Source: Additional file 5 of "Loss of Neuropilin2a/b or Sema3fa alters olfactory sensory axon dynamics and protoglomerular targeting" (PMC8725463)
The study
The authors ask how two classes of olfactory sensory neurons, OMP-class and TRPC2-class, send axons from the olfactory epithelium to separate targets (protoglomeruli) in the olfactory bulb. They test the receptors nrp2a and nrp2b and the ligand sema3fa using mutants and live imaging.

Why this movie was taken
It shows one olfactory hemisphere of a living, anaesthetised sema3fa+/- larva, the heterozygous sibling used for comparison with sema3fa-/- larvae. Green is TRPC2:Venus (TRPC2-class neurons and their axons); magenta is OMP:RFP (OMP-class neurons and their axons). Single panel: each frame is a maximum projection of a spinning-disk confocal z-stack with 1 µm steps. Stacks were rotated to a standard orientation, and left hemispheres were mirrored. Imaging starts at 32 hours post fertilization; frames are 10 min apart, with a printed clock from 0 to 680 min. Scale bar 20 µm.

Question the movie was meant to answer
Where do TRPC2-class axons go in the developing bulb relative to OMP-class axons, and how do they behave over time, in a sema3fa heterozygote?

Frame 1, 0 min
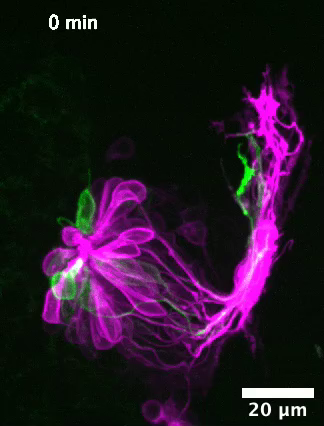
This is the early olfactory pathway, in which sensory neurons in the epithelium send dendrites to the nasal pit and axons into the forebrain. From other work, OMP-class neurons are mainly ciliated and TRPC2-class neurons microvillous, and their axons end in separate, non-overlapping protoglomeruli, the precursors of glomeruli (PMC5637265). The experiment asks whether the secreted semaphorin Sema3fa, acting through neuropilin-2 receptors, helps keep TRPC2 axons out of the wrong territory. This heterozygote keeps one working gene copy, so it provides the comparison for the mutants.

At 32 hpf the pathway is already wired through to the bulb but still growing. The neurons form a rosette, their dendrites converging on the presumptive pit and their axons leaving from the opposite ends. These axons gather into a thick fascicle that turns and runs along the bulb. OMP axons dominate it and reach farthest, ending in a spiky, branched tuft. TRPC2 neurons are fewer, and their axons share the trunk, where the two reporters overlap in projection. Beyond the trunk, a strong TRPC2 axon veers to the side facing the epithelium and ends in a broad, branched tip, probably a growth cone. From the same stalk, a thin process carrying both reporters faintly reaches about 10 µm toward the epithelium. Fainter TRPC2 processes continue beside the OMP axons, so the two classes are only partly separated. Whether these processes persist or retract cannot be judged yet.

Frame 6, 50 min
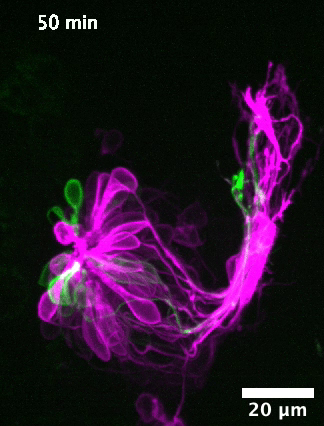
The TRPC2 axon that left the trunk is pausing and probing rather than advancing. Its long, branched tip draws in by several micrometres within about 20 min, becoming a compact knot. It then puts out short processes again but does not regain its earlier reach. This supports the growth-cone reading: actin-rich protrusions probably collapse and re-form as the tip samples local cues, though a target contact or a Sema3fa response would look the same here. Its stalk stays anchored where it leaves the fascicle, so the axon itself has not been withdrawn. The faint dual-labelled process on the same stalk behaves alike: it shrinks from about 10 µm to nothing visible by 30–40 min, then sends out a thin thread at 50 min.

The fainter TRPC2 process beside the OMP axons persists and now reaches the base of the OMP tuft. OMP tips keep reshaping their filopodia with little net advance, while a spiky OMP sprout emerges from the trunk's far side. On the side facing the epithelium, a soma-sized, weakly OMP-labelled oval bulges from the trunk by 50 min, probably a cell lying against it.

In the epithelium, the outermost TRPC2 neuron loses its thin outward process. Its soma rounds up farther from the pit on a narrow neck, probably its dendrite taking shape.

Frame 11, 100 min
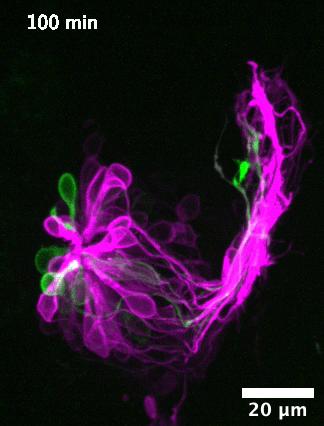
A second axon is now exploring well away from the trunk while the strongly TRPC2-labelled one still stalls. The bright knot changes shape but stays compact and anchored on its stalk. Beside it, the faint process that probed and withdrew during the first 50 min re-extends from about 80 min toward the epithelium, then turns to run roughly parallel to the bulb tract. By 100 min it has a small swelling, probably its growth cone, with a thin process reaching about 13 µm beyond, most likely a filopodium. It is therefore an established process making repeated attempts rather than a new arrival.

This axon carries both reporters weakly and about equally, so it may belong to a neuron expressing both, although paired axons could look the same. The stalk therefore probably holds more than one axon.

The TRPC2 process alongside the OMP tract persists, brightening and branching near its end without clear advance. OMP axons thicken the stretch between trunk and tuft, probably as followers join and bundle along earlier axons, while their farthest tips continue remodelling with little net gain.

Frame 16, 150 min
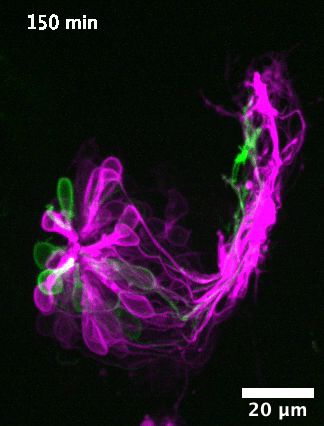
TRPC2 axons are now converging rather than spreading: the strongly labelled one ends its stall and moves back toward the tract. From 110 min its knot stretches and sends out branches. By 150 min it lies about 5 µm farther along, and its processes meet or overlap the TRPC2 process beside the OMP axons. Contact with sister axons may stabilise it, though projection could bring separate depths together.

The dual-labelled axon, by contrast, loses its lead again. Its long extension shortens and briefly re-forms, leaving only a small spiky stub near the stalk by 140–150 min. Having withdrawn once before and regrown, it is probably cycling through exploration rather than being eliminated; withdrawal from a repellent or simple lack of adhesive support would both fit.

Another TRPC2 process emerges from the trunk around 110 min and extends along the stalk, probably a follower using it as a track. OMP tips still remodel, with one branch reaching toward the epithelium while the leading tip draws back slightly. The outermost TRPC2 soma elongates and its narrow neck becomes less distinct, so that shape was not a settled step in dendrite formation.

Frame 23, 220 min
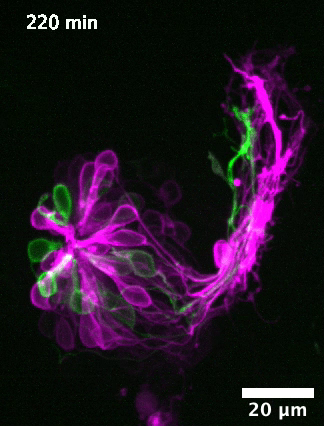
The strongly labelled TRPC2 axon is now in an extension phase. Its former knot draws out into a branched arbor, and its bright tip gains roughly 10 µm along the epithelium-facing side of the OMP bundle, still short of the OMP tuft. The tip trims and regrows branches by 210–220 min, so it is probably still sampling, following the TRPC2 processes already there.

The dual-labelled axon resumes as well: it re-extends about 10 µm by 200 min, and by 220 min ends in a broad, flattened growth cone directed away from the tract, so whatever checked it earlier was not permanent. TRPC2 axons also start to test the opposite side of the trunk, where a spiky tip appears at 160 min, is gone by 170 min and reappears at 190–200 min before withdrawing again.

The OMP-labelled oval beside the trunk, overlain by brighter OMP membrane and a spike at 110–170 min, re-emerges as a rounded, membrane-outlined body the size of a soma, perhaps a displaced neuron. In the epithelium, a weakly TRPC2-positive neuron rounds up from a long spindle, leaving distinct narrow processes on both sides. OMP tips remodel with little net gain.

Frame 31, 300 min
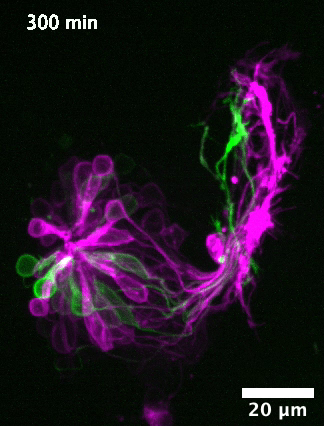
The pathway loses a TRPC2 neuron while its surviving TRPC2 axons keep advancing. A strongly labelled soma at the rosette's edge, intact at 240 min, loses its outline by 250 min, breaks into separate round bodies outside the rosette by 260 min, and is almost gone by 300 min. A TRPC2 process that converges with it near the pit beads at the same moment and disappears by about 290–300 min, so it is probably part of the same cell. That sequence strongly suggests apoptosis and clearance, though cause and phagocyte are unseen. Over the same period a bright TRPC2 swelling appears in the trunk, shifts several micrometres back toward the epithelium beside the OMP body, and becomes compact by 300 min: a retracting axon tip and a stalled growth cone would both fit.

In the bulb, the branched TRPC2 arbor gains roughly 5 µm, now reaching the base of the OMP tuft. Its stalk visibly splits into two strands by 290 min, supporting more than one axon. The dual-labelled axon slims and turns parallel to the tract by 250 min; its tip arches toward the tuft at 260–270 min, then shortens, so any contact was brief. A spiky TRPC2 tip emerges above the OMP body by 300 min, probably a follower, and another TRPC2 growth cone returns to the trunk's far side, branching to about 8 µm at 280 min before shortening. OMP tips still make no net advance, but a compact, spiky OMP mass stands out within the trunk, perhaps a protoglomerulus beginning to form.

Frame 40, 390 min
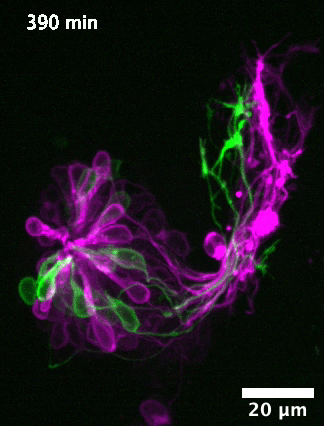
TRPC2 axons are recruiting followers on both sides of the trunk. The TRPC2 tip that was a spiky stub beside the trunk at 300 min extends on its own path next to the older stalk, pauses to spread into a broad growth cone around 360 min, then meets or overlaps the dual-labelled axon by 380 min, roughly 15 µm on. Its thin shaft still runs back past the OMP body to the trunk. This suggests attraction to, or adhesion with, earlier axons. The TRPC2 growth cone on the far side now lasts, climbing alongside the trunk from about 330 min. It need not be lost: in a wild-type bulb at 72 hpf, TRPC2 axons occupy a small territory on that side too.

The main TRPC2 arbor splays and re-branches, and fine processes overlap the OMP bundle at 330–370 min without a lasting hold. The thick OMP bundle holds its position until a narrow spike juts about 6 µm into the tuft at 390 min, a momentary probe so far.

The OMP body beside the trunk becomes a membrane ring with a dense clump, making a growth cone unlikely; a degenerating cell is possible. Several TRPC2 somata and axons brighten, probably from reporter accumulation as they mature. Among them is a thin axon that leaves the cluster of somata farthest from the bulb and curves round the rosette's outer edge to the trunk.

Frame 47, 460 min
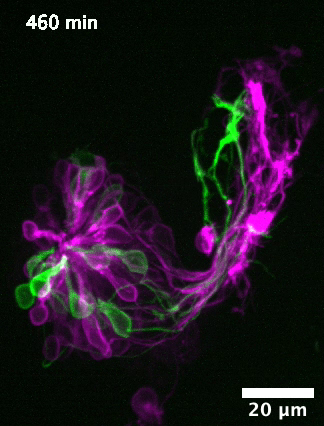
TRPC2 axons are consolidating on the epithelium-facing side, while OMP axons show no net gain. The main TRPC2 arbor trades its spiky upper tuft for thicker branches. It holds its position, but one branch lies over the OMP bundle tip at 410–440 min and just clears the far side at 440 min, then is gone by 450 min, so any crossing is brief. This fits partial segregation maintained by sampling, though projection may merge separate depths.

The OMP bundle's spike into the tuft is gone by 410 min, leaving a blunt end and a faint mesh of OMP processes ahead of it. That probe was therefore not consolidated.

The TRPC2 growth cone opposite thins from 400 min, shrinks to a stub by 440 min and leaves only faint threads, so it did not persist. Meanwhile, TRPC2 signal appears over the bright OMP mass nearby, perhaps an axon tracking along the trunk.

The dual-labelled tip splays, then re-extends and arches toward the arbor. The follower strand beside it puts out side branches near its base at 420–440 min while its shaft keeps its link to the trunk. By 460 min that shaft lies against the ringed OMP body, so this looks like interstitial branching from an anchored axon.

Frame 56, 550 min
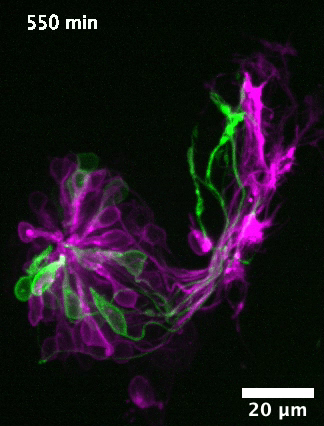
TRPC2 axons are testing OMP territory repeatedly but keep their main foothold on the epithelium-facing side. The main arbor sends thin branches across the OMP bundle at about 490, 520 and 540 min, and at 530–540 min another runs up the bundle's edge to its end. Each has shortened or gone within 10–20 min. Opposite, a TRPC2 process extends past the bright OMP mass at 470–480 min and draws back. A second leaves lower on the trunk from about 510 min, reaches about 12 µm at 540 min and shortens again, while TRPC2 signal now runs up over the mass itself. Local repulsion or insufficient adhesion could each explain the brief sorties. The OMP tip sharpens and forks, with only a slight advance.

The dual-labelled tip arches, forks and slims without net gain. The lower strand keeps running along the edge of the ringed OMP body to the trunk while swellings form along its shaft, so it is probably a stable axon that happens to pass, or adheres to, that body.

In the epithelium, a TRPC2 axon that was nearly straight becomes wavy by 530–550 min, as neighbouring axons also bend. The gap between its soma and the trunk hardly narrows in projection, so added axon length, tissue compression or a change in depth could each make the slack.

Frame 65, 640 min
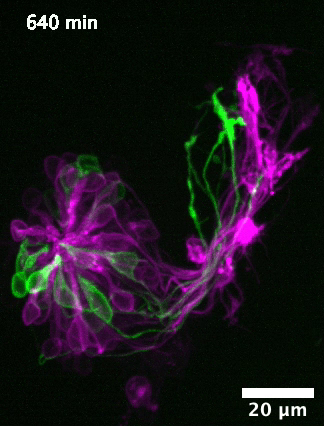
TRPC2 axons can cross the OMP bundle, but the main arbor does not hold ground there. One branch shoots across around 610 min and clears the far side by 620 min, about 13 µm long, its boldest crossing so far, then shrinks to a short stub by 630 min. Contact with OMP axons therefore does not block it outright; local repulsion or poor adhesion could explain the withdrawal. In contrast, the TRPC2 process tracking over the bright OMP mass repeatedly reshapes yet persists, ending about 8 µm farther beyond the mass. Segregation is thus incomplete here, unless this axon is passing through toward a TRPC2 target of its own.

The dual-labelled tip arches toward the arbor at 580 min, collapses to a knob by 610 min, then sends out a thin process again. As the ringed OMP body shrinks, its lower strand is seen to run past it into the trunk, so the axon does not depend on that body. The body becomes lumpier, consistent with degeneration or engulfed debris.

In the epithelium, the wavy TRPC2 axon straightens as its soma draws 2–3 µm away from the trunk, as expected if tension takes up the slack.

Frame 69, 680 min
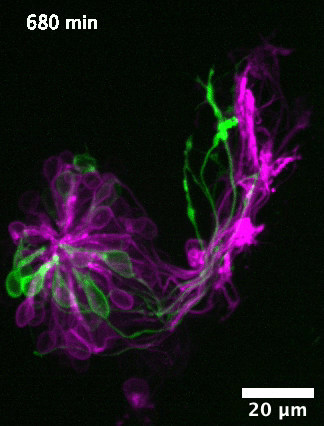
TRPC2 axons end the movie growing beside the OMP bundle rather than through it. The main arbor's leading branch lengthens by about 5 µm along the epithelium-facing side, slims and forks, so its tip now lies roughly level with the end of the bright OMP bundle. Its side branch curls, briefly sends a spur along the bundle's edge at 660 min, then thickens into a stub that touches or overlaps that edge without crossing again. Growth is thus sustained alongside OMP axons but not across them, as local repulsion or preferential adhesion could produce.

The TRPC2 process over the bright OMP mass keeps its ground, so segregation remains incomplete or this axon is still on its way to another target. The dual-labelled tip loses its thin process toward the arbor by about 670 min, and a side branch from its lower strand lasts only around 650 min. OMP axons likewise extend and withdraw a side process, with no net advance. This one heterozygote cannot show how much Sema3fa contributes.

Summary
Olfactory neurons radiate around the presumptive nasal pit and send axons through a shared trunk into the forebrain, where growth cones extend, sample and withdraw. At 0 min OMP axons already lead. A strongly labelled TRPC2 axon stalls until about 100 min, then rejoins other TRPC2 processes by 150 min and reaches the base of the OMP tuft by 300 min. A weakly dual-labelled axon on the same stalk, present from 0 min, extends and withdraws repeatedly. A TRPC2 follower leaves the trunk at 300–380 min and meets it, forming a second foothold on the epithelium-facing side. The main arbor sends branches over the OMP bundle at about 410–440, 490, 520, 540 and 610–620 min, and all withdraw. By 680 min it lies beside the bundle, with its tip roughly level with the bundle's end. On the trunk's far side, TRPC2 growth cones come and go from 160 min; one lasts from about 300 to 440 min, and another process later persists over a bright OMP mass. OMP tips remodel throughout without lasting gain, while that compact OMP mass becomes distinct by 300 min. In the epithelium, one TRPC2 neuron breaks up at 250–300 min, while other TRPC2 neurons brighten, probably as they mature and accumulate reporter.

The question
The movie answers this partly. In this heterozygote, most strongly labelled TRPC2 axons share the OMP trunk, then separate toward the epithelium-facing side. The separation is modest at 0–150 min and clear at 300, 550 and 680 min. Their behaviour is exploratory: they pause, branch and cross OMP territory for 10–40 min at a time, while stalks and main arbor persist. A TRPC2 process over the bright OMP mass remains at 680 min. This may be incomplete segregation, but in the authors' wild-type bulb at 72 hpf TRPC2 axons end both on the epithelium-facing side and in a smaller far-side territory, so it may be a normal route. Maximum projection cannot prove contact or crossing at one depth, protoglomeruli are not marked, and one heterozygote cannot show whether Sema3fa causes the pattern. The single sema3fa-/- companion also forms an epithelium-facing TRPC2 arbor and sends far-side processes, so several siblings of each genotype, including wild type, are needed.

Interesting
1. The dual-labelled axon carries both reporters about equally at 90–120 min, but is mainly TRPC2-labelled later. The shift is under way by 270 min, as TRPC2 signal roughly doubles, before the follower arrives at 380 min. A neuron may be settling its identity; loss of OMP signal through bleaching, as the whole OMP reporter dims, and another TRPC2 axon joining unseen are alternatives. Confidence is low to moderate. Sparse labelling with lineage tracing and single-plane imaging would separate these.

2. A TRPC2 neuron fragments within about 50 min as a neighbouring process, probably its own, beads and disappears. Over the same period a TRPC2 swelling in the trunk shifts back toward the epithelium and is gone by 310 min, possibly its retracting axon. Apoptosis during normal turnover or competition for targets is likely, but phototoxicity is possible. Confidence is moderate to high for death, low for cause and for the axon. A live caspase or annexin V reporter, a microglial marker and low-light controls would test it.

3. An OMP-labelled body lies beside the trunk from about 50 min and later becomes ringed and lumpy, while a TRPC2 strand runs along its edge to the trunk at about 460–570 min. It could be a displaced, dying neuron or a phagocyte containing debris. The strand stays joined to the trunk and persists as the body shrinks, so a guiding role is doubtful. Confidence is low. Nuclear and phagocyte markers would identify it, and ablation would test any effect on the strand.

